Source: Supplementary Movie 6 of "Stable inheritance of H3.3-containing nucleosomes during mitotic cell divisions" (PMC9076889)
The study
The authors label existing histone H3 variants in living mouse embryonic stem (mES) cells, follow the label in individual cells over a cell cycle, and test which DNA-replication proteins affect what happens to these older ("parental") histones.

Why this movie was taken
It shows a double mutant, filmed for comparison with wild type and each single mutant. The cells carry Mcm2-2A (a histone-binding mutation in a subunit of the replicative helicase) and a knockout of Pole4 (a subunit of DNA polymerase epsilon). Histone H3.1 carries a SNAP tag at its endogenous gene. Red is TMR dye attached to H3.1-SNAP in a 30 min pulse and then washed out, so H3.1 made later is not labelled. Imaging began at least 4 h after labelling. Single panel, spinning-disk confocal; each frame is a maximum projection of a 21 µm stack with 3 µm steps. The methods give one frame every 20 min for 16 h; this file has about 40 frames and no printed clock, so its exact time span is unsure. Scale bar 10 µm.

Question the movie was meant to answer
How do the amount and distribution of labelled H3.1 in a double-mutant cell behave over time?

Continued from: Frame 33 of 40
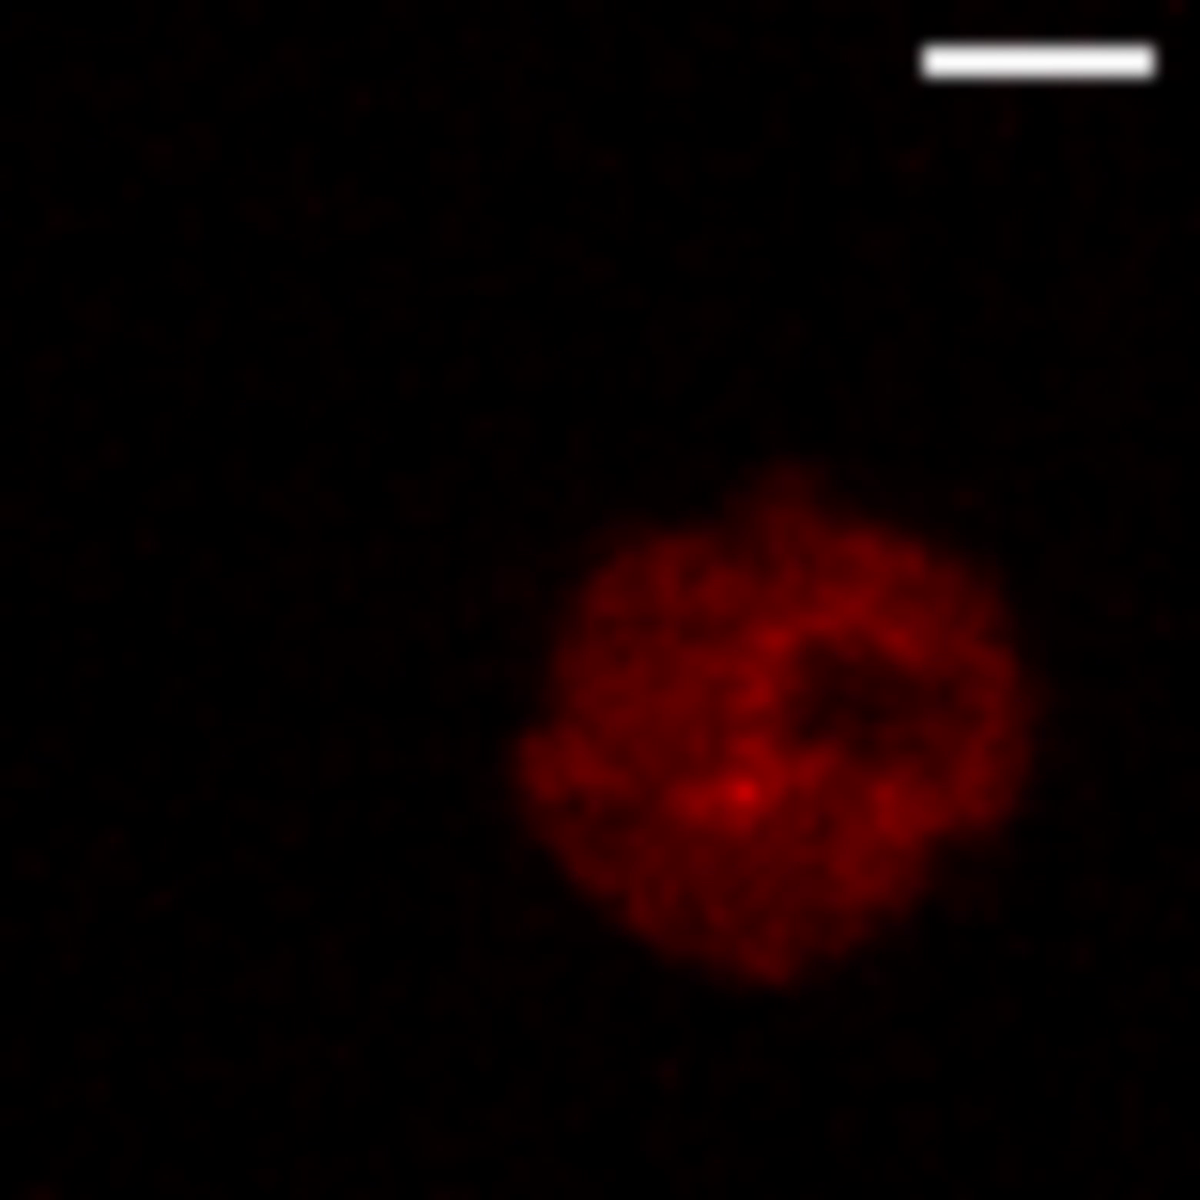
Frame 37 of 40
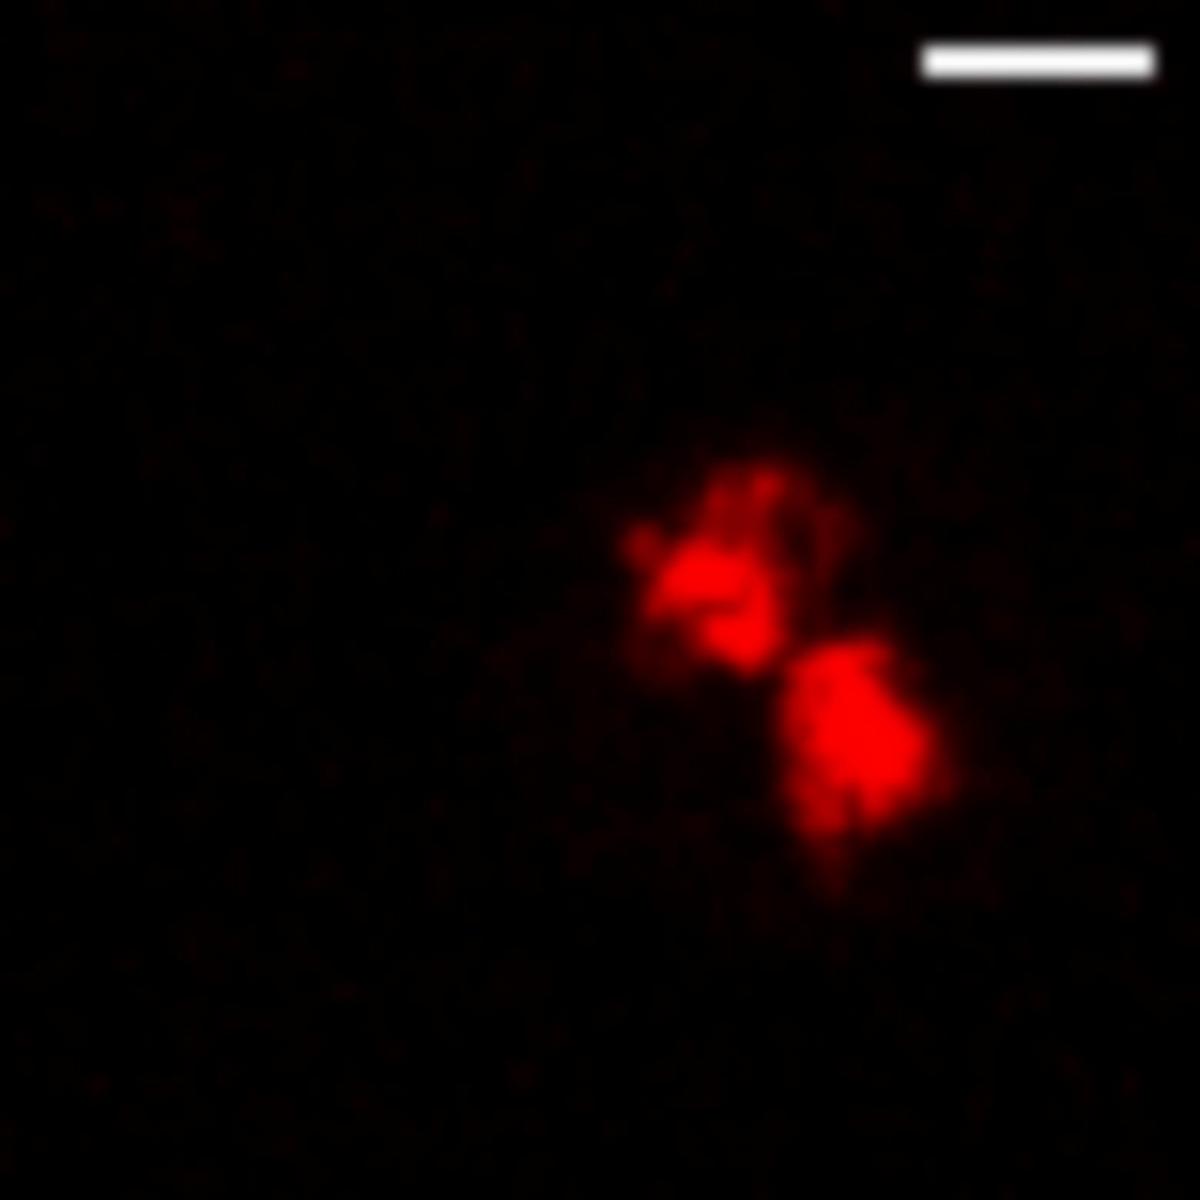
The cell enters mitosis within one 20 min step at the stated rate. Through frame 36 the nucleus only rocks and shifts its lobes, and the probable nucleolus stays outlined. By frame 37 the old H3.1 sits on condensed chromosomes, in a ragged bar about 20 µm long pinched into two masses roughly 9 µm apart, as expected once condensins have packed the chromosomes and the envelope and nucleolus have gone. The masses are still joined by weaker signal, and a faint haze fills the cytoplasm on both flanks of the bar. This fits one rounded mitotic cell with a late prometaphase or metaphase plate seen side-on better than two separated sets; wild-type and Pole4-knockout cells of the same study also show pinched plates. Early anaphase or some misaligned chromosomes, suggested by looser chromatin on one mass, are not excluded.

TMR-H3.1 brightens through packing, since no new label can form. The brightest parts saturate and the plate overlaps itself in depth, so total label cannot be judged in this frame.

Just before mitosis the summed label was about 14% below the first frame. If about 12 h of filming covered much of S phase, most parental H3.1 survived on chromatin, and the gradual shortfall sets a rough limit on loss, with bleaching and growth in depth included.

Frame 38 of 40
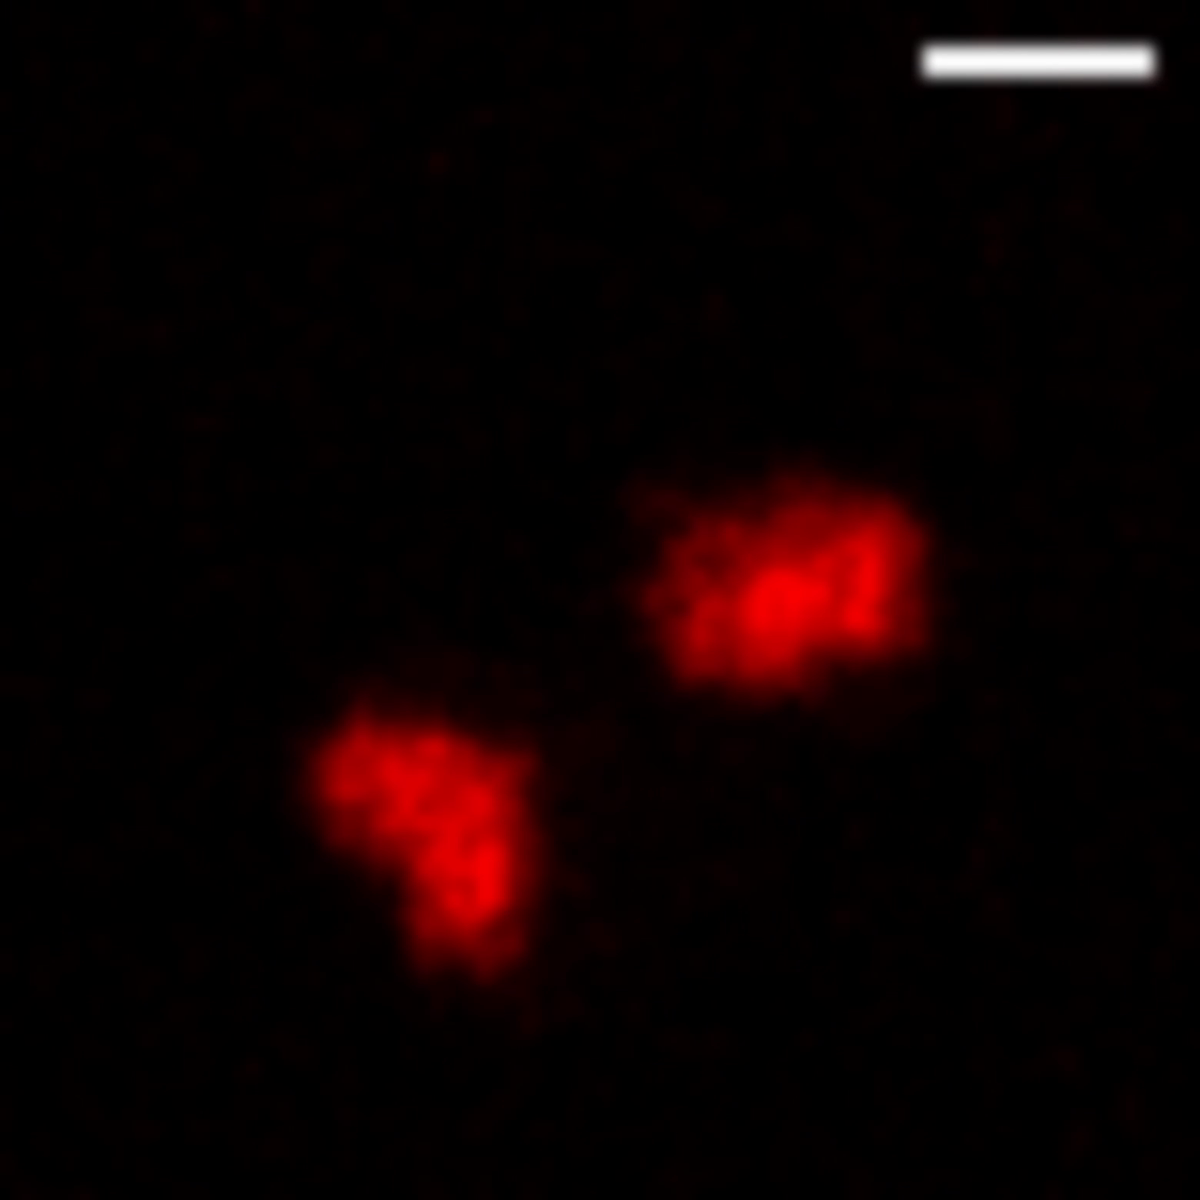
The cell has separated its chromosomes into two daughter sets, which are now probably in telophase or very early G1. They lie about 18 µm apart with no visible chromatin bridge, and each measures roughly 12 by 9 µm with an irregular, grainy texture, as expected when condensin-packed chromatin starts to loosen and nuclei re-form. This makes apoptotic fragmentation unlikely.

The daughters lie almost at right angles to the bar of chromosomes in the previous frame, as they should if that bar was a plate seen side-on and the spindle pulled sisters away from it on either side. Anaphase falls between frames.

Both daughters inherit substantial old H3.1, sharing the label about 51 to 49. The signal is no longer saturated, and the two together carry at least as much label as the mother nucleus did just before mitosis, so chromosome condensation and segregation cost no visible H3.1. TMR-H3.1 has dimmed mainly in the densest cores, as decondensation begins. Similar totals cannot test leading- versus lagging-strand bias, which would average out over many origins, and modest loss during S phase remains unresolved.

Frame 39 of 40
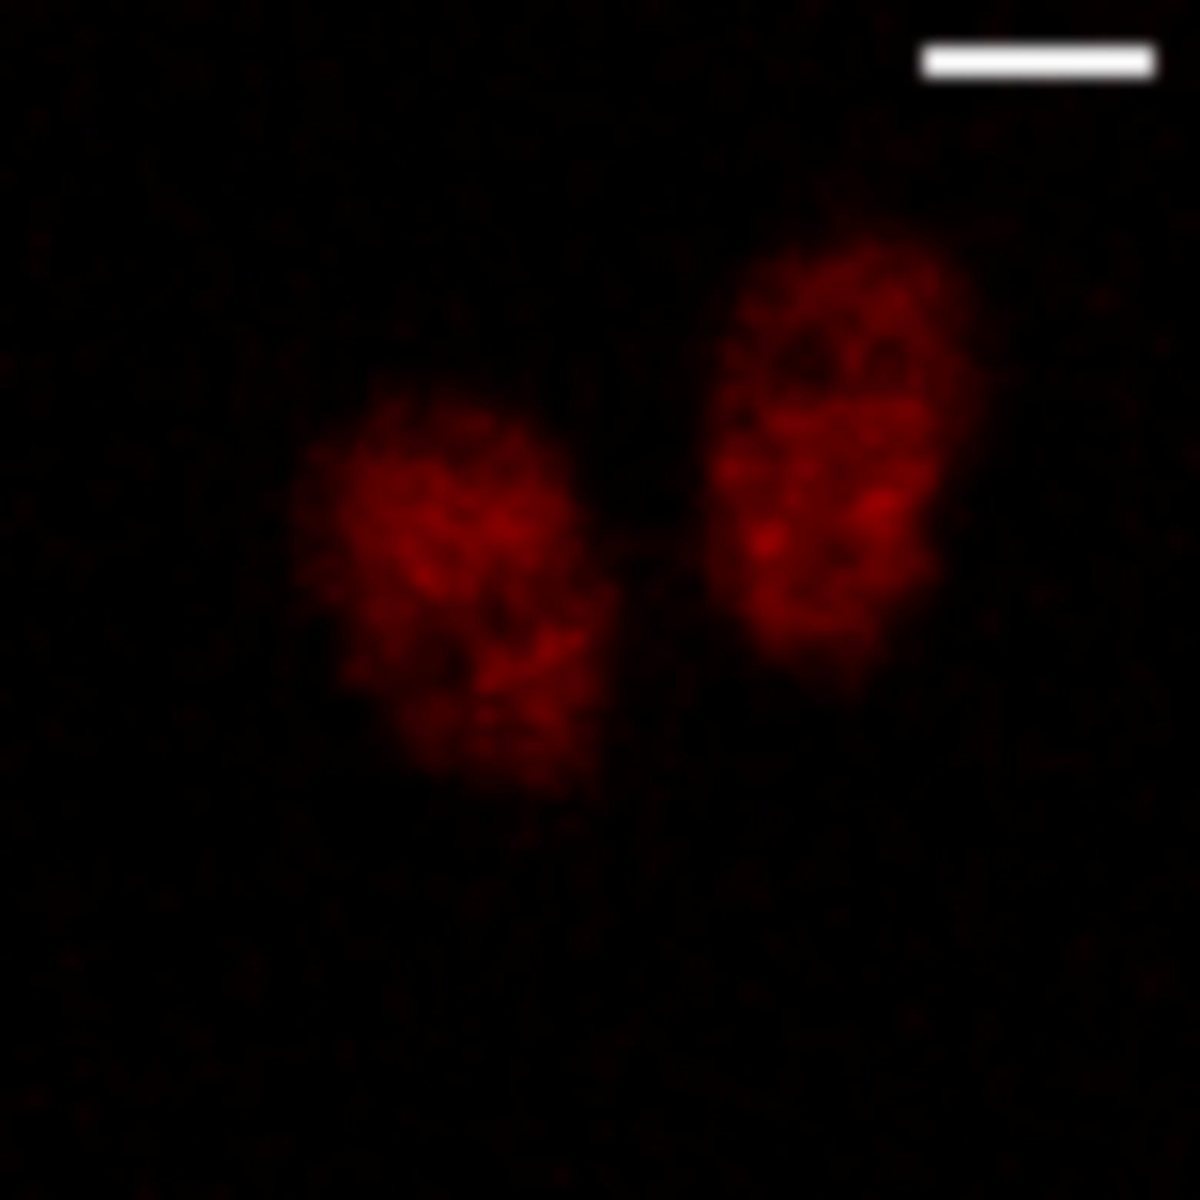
The two daughters have rebuilt interphase-like nuclei and are now probably in early G1. Each nucleus roughly doubles in projected area, to about 17–19 by 11–13 µm, as its grainy chromosome mass opens into a mesh with smoother edges. This fits condensin release, nuclear envelope re-formation and swelling by nuclear import. Small dark pockets appear in both daughters, probably nucleoli reassembling, and compact H3.1-rich foci, clearest in one daughter, may be chromocentres.

TMR-H3.1 falls to just over half its previous brightness in both daughters together, while the summed label of the pair drops only about 8%. The same old histones have therefore spread through looser chromatin; the small remainder could be a focus shift, growth in depth, bleaching or slight loss.

The daughters stay about 17 µm apart while the pair moves 6–10 µm, and no bridge is visible, so segregation looks clean. They still hold old H3.1 in a ratio of about 52 to 48, so parental H3.1 survives mitosis in this double mutant.

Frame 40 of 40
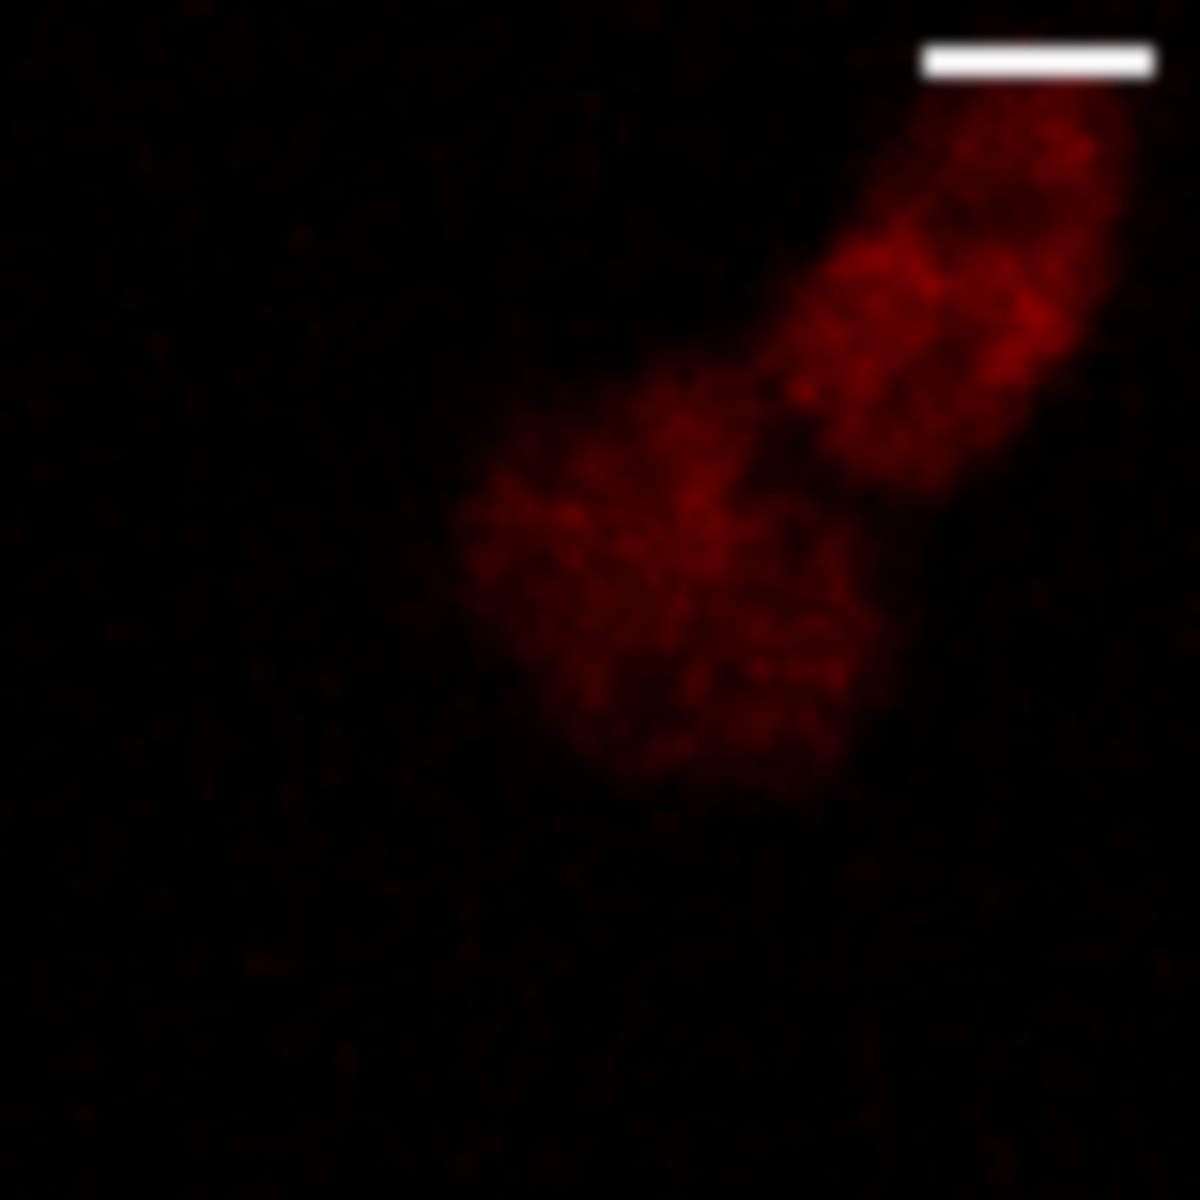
The two daughters continue into early G1, and their nuclei keep spreading as chromatin loosens and the cells probably flatten after mitotic rounding. The spreading is unequal: one nucleus broadens to about 20 by 16 µm, roughly 1.3 times its previous projected area, while its sister stays an elongated oval, partly hidden by the scale bar. Both move about 9 µm, yet their centres stay about 17 µm apart, so their edges nearly touch because the nuclei have widened.

TMR-H3.1 dims by about a quarter in the broader daughter and hardly at all in its sister, and the broader one's mesh looks finer, with no compact foci as clear as before. The broader daughter's summed label is almost unchanged, so the same old histones are spread more thinly; sudden loss is not needed to explain the dimming.

Overall, this double mutant cell keeps most of its visible parental H3.1 through mitosis and passes it to both daughters, which together carry roughly 85–90% of the label present in the first frame. Gradual loss during S phase remains possible, because bleaching and growth in depth could also account for that shortfall.

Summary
This mES cell carries a fixed cohort of old H3.1, because TMR marked only the H3.1-SNAP present during the pulse. At each replication fork, displaced parental H3-H4 must be returned to the new strands or lost, and this mutant impairs two return routes, through Mcm2 and Pole4. At the stated rate, frames 1–36 (0 to about 11 h 40 min) show one soft interphase nucleus that rotates, folds, stretches and recoils, while its projected area grows by about 40%. Old H3.1 stays in a chromatin mesh, with brighter perinucleolar foci, probably chromocentres. The label dims per unit area mostly because it spreads: summed over the nucleus it holds level to frame 10, then declines slowly, to about 86% of the start by frame 36. In frame 37 (about 12 h), chromatin is condensed into a pinched plate, probably late prometaphase or metaphase. By frame 38 two daughter sets lie apart, at right angles to the plate, and in frames 39–40 (to about 13 h) they rebuild interphase nuclei and spread. They share the old H3.1 almost equally. Replication itself was not marked, so S phase is inferred from the eventual division.

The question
The movie answers the distribution part clearly and the amount part partly. Old H3.1 stays on chromatin through interphase (frames 1–36), remains on condensed chromosomes (frame 37) and is divided about 51 to 49 between the daughters (frame 38), so the double mutant does not lose it completely. For amount, the summed label falls about 14% before division. Measured the same way, two wild-type cells in companion movies change by only about 3% up or down while their nuclei grow at least as much, a Pole4-knockout cell falls about 11%, and an Mcm2-2A cell falls about 12%. This fits modest parental H3.1 loss in the mutants, and other work on acute double disruption found parental histone recycling reduced by 15–20% (PMC11837984). But these are one or two cells each, imaging settings may differ, and a maximum projection is not a true total, so neither loss nor an excess over the single mutants is proven.

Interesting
The main H3.1-rich focus stays about twice as bright as the mesh for most of interphase (frames 1–19), and 1.7 to 2.1 times as bright up to frame 36. Probable pericentromeric heterochromatin therefore keeps its share of old H3.1 even with both routes impaired. I am moderately confident of the ratio, less of the identity; chromocentre and PCNA markers would test it.

The slow decline of the summed label starts only after frame 10. It could mark the start of S phase, with loss at forks, but bleaching or thickening of the nucleus could look similar. My confidence is low; PCNA imaging with summed z-stacks in all genotypes would tell.

The sister nuclei diverge in frame 40: one spreads and dims by a quarter, but its summed label is almost unchanged. Different cell flattening or nuclear import is likelier than unequal inheritance. I am fairly confident of the spreading, less of its cause; volume measurements and an import reporter would separate these explanations.

